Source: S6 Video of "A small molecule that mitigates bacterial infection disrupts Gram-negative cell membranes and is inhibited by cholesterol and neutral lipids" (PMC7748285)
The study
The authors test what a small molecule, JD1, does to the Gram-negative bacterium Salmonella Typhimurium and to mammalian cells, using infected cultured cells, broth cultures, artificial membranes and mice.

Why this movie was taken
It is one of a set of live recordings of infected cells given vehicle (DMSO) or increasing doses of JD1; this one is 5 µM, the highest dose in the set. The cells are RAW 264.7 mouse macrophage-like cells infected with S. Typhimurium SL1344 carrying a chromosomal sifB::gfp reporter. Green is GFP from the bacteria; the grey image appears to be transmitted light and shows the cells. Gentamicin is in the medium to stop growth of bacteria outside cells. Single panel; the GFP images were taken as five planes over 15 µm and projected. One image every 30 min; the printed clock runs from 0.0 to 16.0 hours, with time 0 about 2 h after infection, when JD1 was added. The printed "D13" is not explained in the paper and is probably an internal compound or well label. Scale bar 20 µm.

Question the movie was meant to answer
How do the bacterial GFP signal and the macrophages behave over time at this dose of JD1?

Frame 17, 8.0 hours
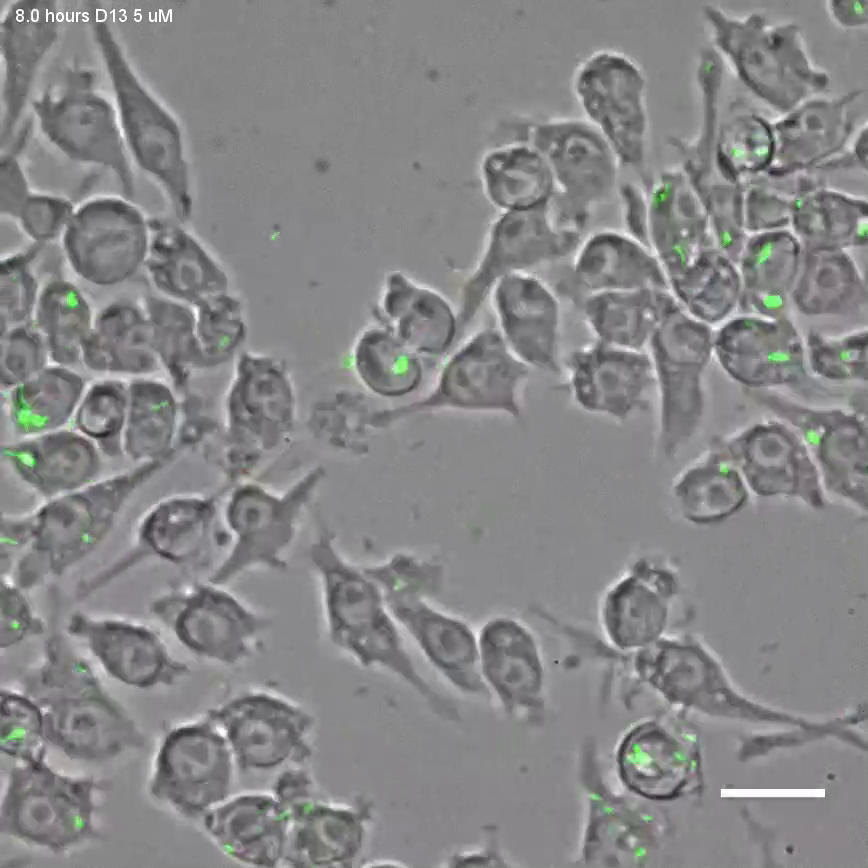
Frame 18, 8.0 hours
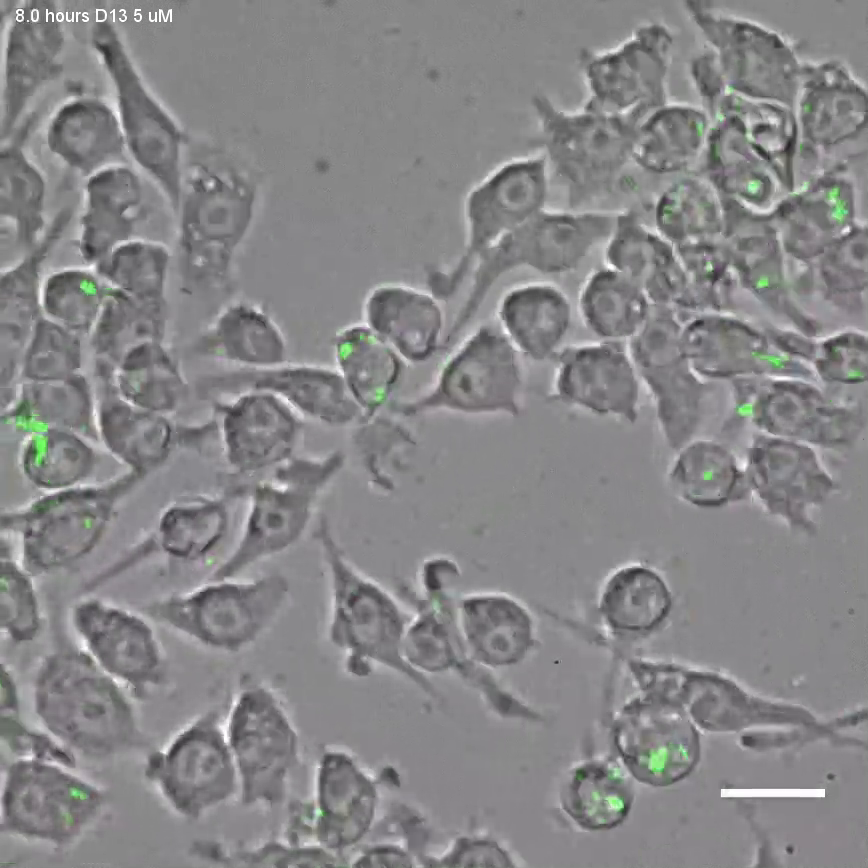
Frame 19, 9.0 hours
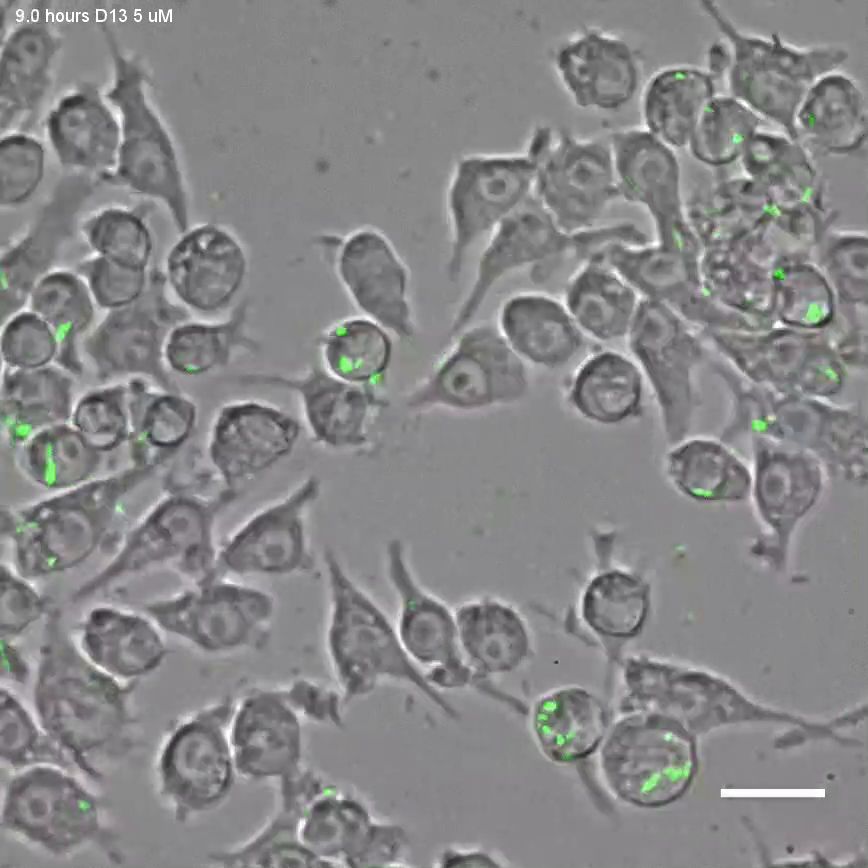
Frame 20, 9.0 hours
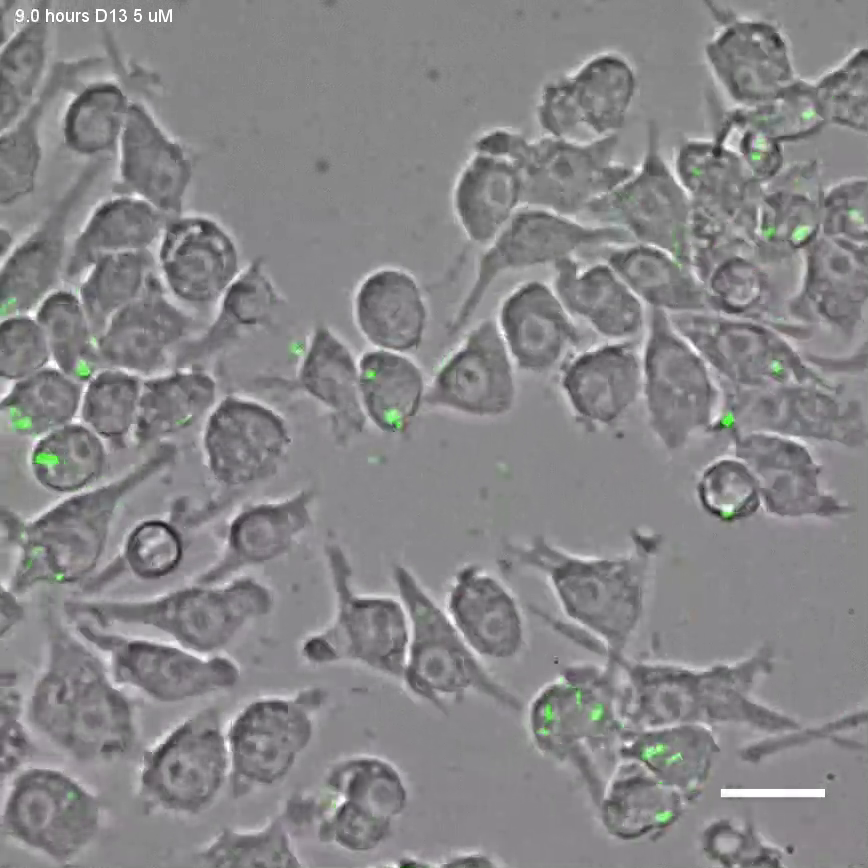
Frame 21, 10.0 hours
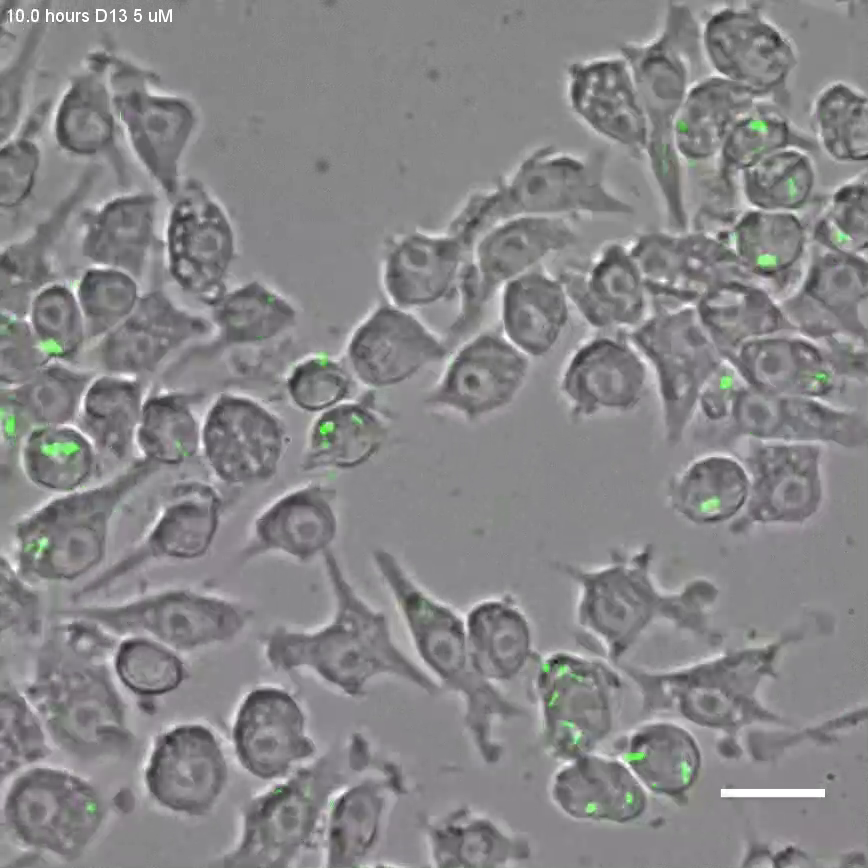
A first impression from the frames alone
Bacterial groups in two hosts of one field have opposite fates: one fades, the other persists as a cohesive bar. Seen: the isolated host right of centre has a bright compact focus near its tip at frame 25. It is smaller at 26-27, a few faint marks at 28-29, and nearly gone by 31-34, while the host stays whole, nearly stationary and undivided. Over the same frames the far-left host keeps a bright bar at its margin, which was already a cohesive patch by about frame 18 and neither fills the cell nor disperses. Established: GFP in bacteria is usually stable, so a fade over about 3 h is faster than expected from promoter shut-off without growth. Inference: both hosts had similar illumination and drug exposure, so bleaching alone is a poor explanation. The bacteria may be lysing in one vacuole and surviving in the other. The survivors could be non-growing, sheltered from JD1, or in a vacuole that leaves their outer membrane intact. Tilt of the group out of the five imaged planes remains possible.

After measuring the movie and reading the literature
Bacterial glow fades unevenly between drug-treated macrophages
In one drug-treated field, four hand-followed groups of glowing Salmonella changed at different rates: one nearly vanished, two lost about half (including the one said to persist) and one kept its glow; why is untested.

The tests that would establish cause cannot be run here: there are no raw planes, no constitutive fluorophore and no viability or membrane dye. What follows is therefore description, with the biology inferred.

With 5 µM JD1, intracellular Salmonella first gain reporter signal and then lose it. The field sum rises from 45k to 379k near clock 8 h and falls to 147k by 16 h. Two of four other movies, at 0.56 and 1.7 µM, do the same; the vehicle and 0.18 µM movies do not. The source paper already plots this average course in Fig 1G.

The two macrophages named do not depart from it in opposite directions. The host right of centre does fade, to about 9% of its displayed signal, while remaining whole. But the far-left bar called persistent also loses about 60%. It starts larger and near the display ceiling, so it stays visible while dimming.

Following two more groups by eye gives four in all: one nearly lost, two at 41 and 52%, one unchanged. The unchanged group started with the same signal as the one nearly lost. That single matched pair makes uniform bleaching or display scaling alone a poor account. It is not a census, and the groups were chosen for being traceable.

Several measurements count against a strong reading. The fading group's largest late drop, between frames 29 and 30, coincides with its appearing about 10 µm away, so focus may contribute. A mid-right group dips to 57% and recovers to 76%, showing that such changes occur without loss. The unchanged group itself varies by up to about 35% between frames. In the 1.7 µM movie one focus holds, but its partner splits and keeps about 41%, a partial repeat only. Single groups were not measured in the vehicle movie.

The likeliest biology is ordinary: growth arrest, with killing and digestion in some vacuoles and survival in others. The CFU plateau near 10^4 and resistance of early-stationary bacteria fit. So does the nearest paper opened, in which non-replicating Salmonella outlast cefotaxime in RAW cells. Reporter shut-off remains open, as a referee noted of SPI-2, and lasting brightness may mark live, dormant or undigested dead bacteria.

What is left as new is small: in the passages read, the source paper follows populations only, and this movie shows four groups decaying at unequal rates.

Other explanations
1. Loss of focus or depth as main cause of R's drop (about 20%): five planes over 15 µm at 0.6 NA. For: most of the late drop is in one step (frames 29-30) with relocation and blurred haze; U shows dip and recovery. Against: five consecutive low frames; decline starts at 27-28 while marks are still sharp; host flat. Not excluded.
2. Reporter shut-off plus bleaching or turnover (about 20%): sifB::gfp depends on SPI-2, and a referee raised SPI-2 inhibition. For: gradual dimming of L and U. Against: R is fast for stable GFP and T stays constant, unless T still expresses. DMSO growth does not exclude bleaching in bacteria making no new GFP.
3. Display clipping: contributes (ceiling flattens L, floor hides dim R), but cannot alone separate R and T from equal starts.
4. Splitting, partial exit or transfer (about 10%): R breaks into marks at frames 27-29; a dot near a neighbour at 30-31 (about 2k) is too small to account for the loss.

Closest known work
Nearest: PMC8096953 (opened): in RAW264.7, cefotaxime from 10 to 24 h strongly reduces replicating Salmonella while non-replicating ones persist, some hosts holding only those. Same: uneven survival under drug in the same host line. Differs: other drug, dual reporters, endpoints.
PMC7748285 (opened, source): population curve and CFU only.
PMC13349091 (opened): live tracking of Salmonella in human macrophages, replication in only some hosts; no drug, no GFP loss.
PMC9601186 (opened): JAV1/JAV2, same sifB::gfp assay, accumulation in phagosomes; passages read give bulk bacterial load only.
PMC6007937 (opened): SAFIRE endpoint assay. PMC10746280 (opened): keyword search returned only references, so nothing concluded.
PMC4138020: search result only.
Left as new: unequal GFP decay under JD1 in 4 hand-followed groups of one movie, a small descriptive addition.

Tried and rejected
'Opposite fates' for the named pair: rejected. Uniform bleaching as sole cause: disfavoured by T, not excluded for non-growing bacteria. Codec lag: disfavoured by frame 31. Repeated frames: mean frame difference 14-18 throughout. Peak brightness: rejected because of clipping. Threshold >20 missed R at frames 30 and 33, so a lower one was used. My earlier wording that the second S5 focus falls to 4-6k is withdrawn: that is one piece of a split group, and about 41% remains in total. Automatic linking over 30 min gaps was not trusted; identities of T, U and the S5 foci rest on eye.

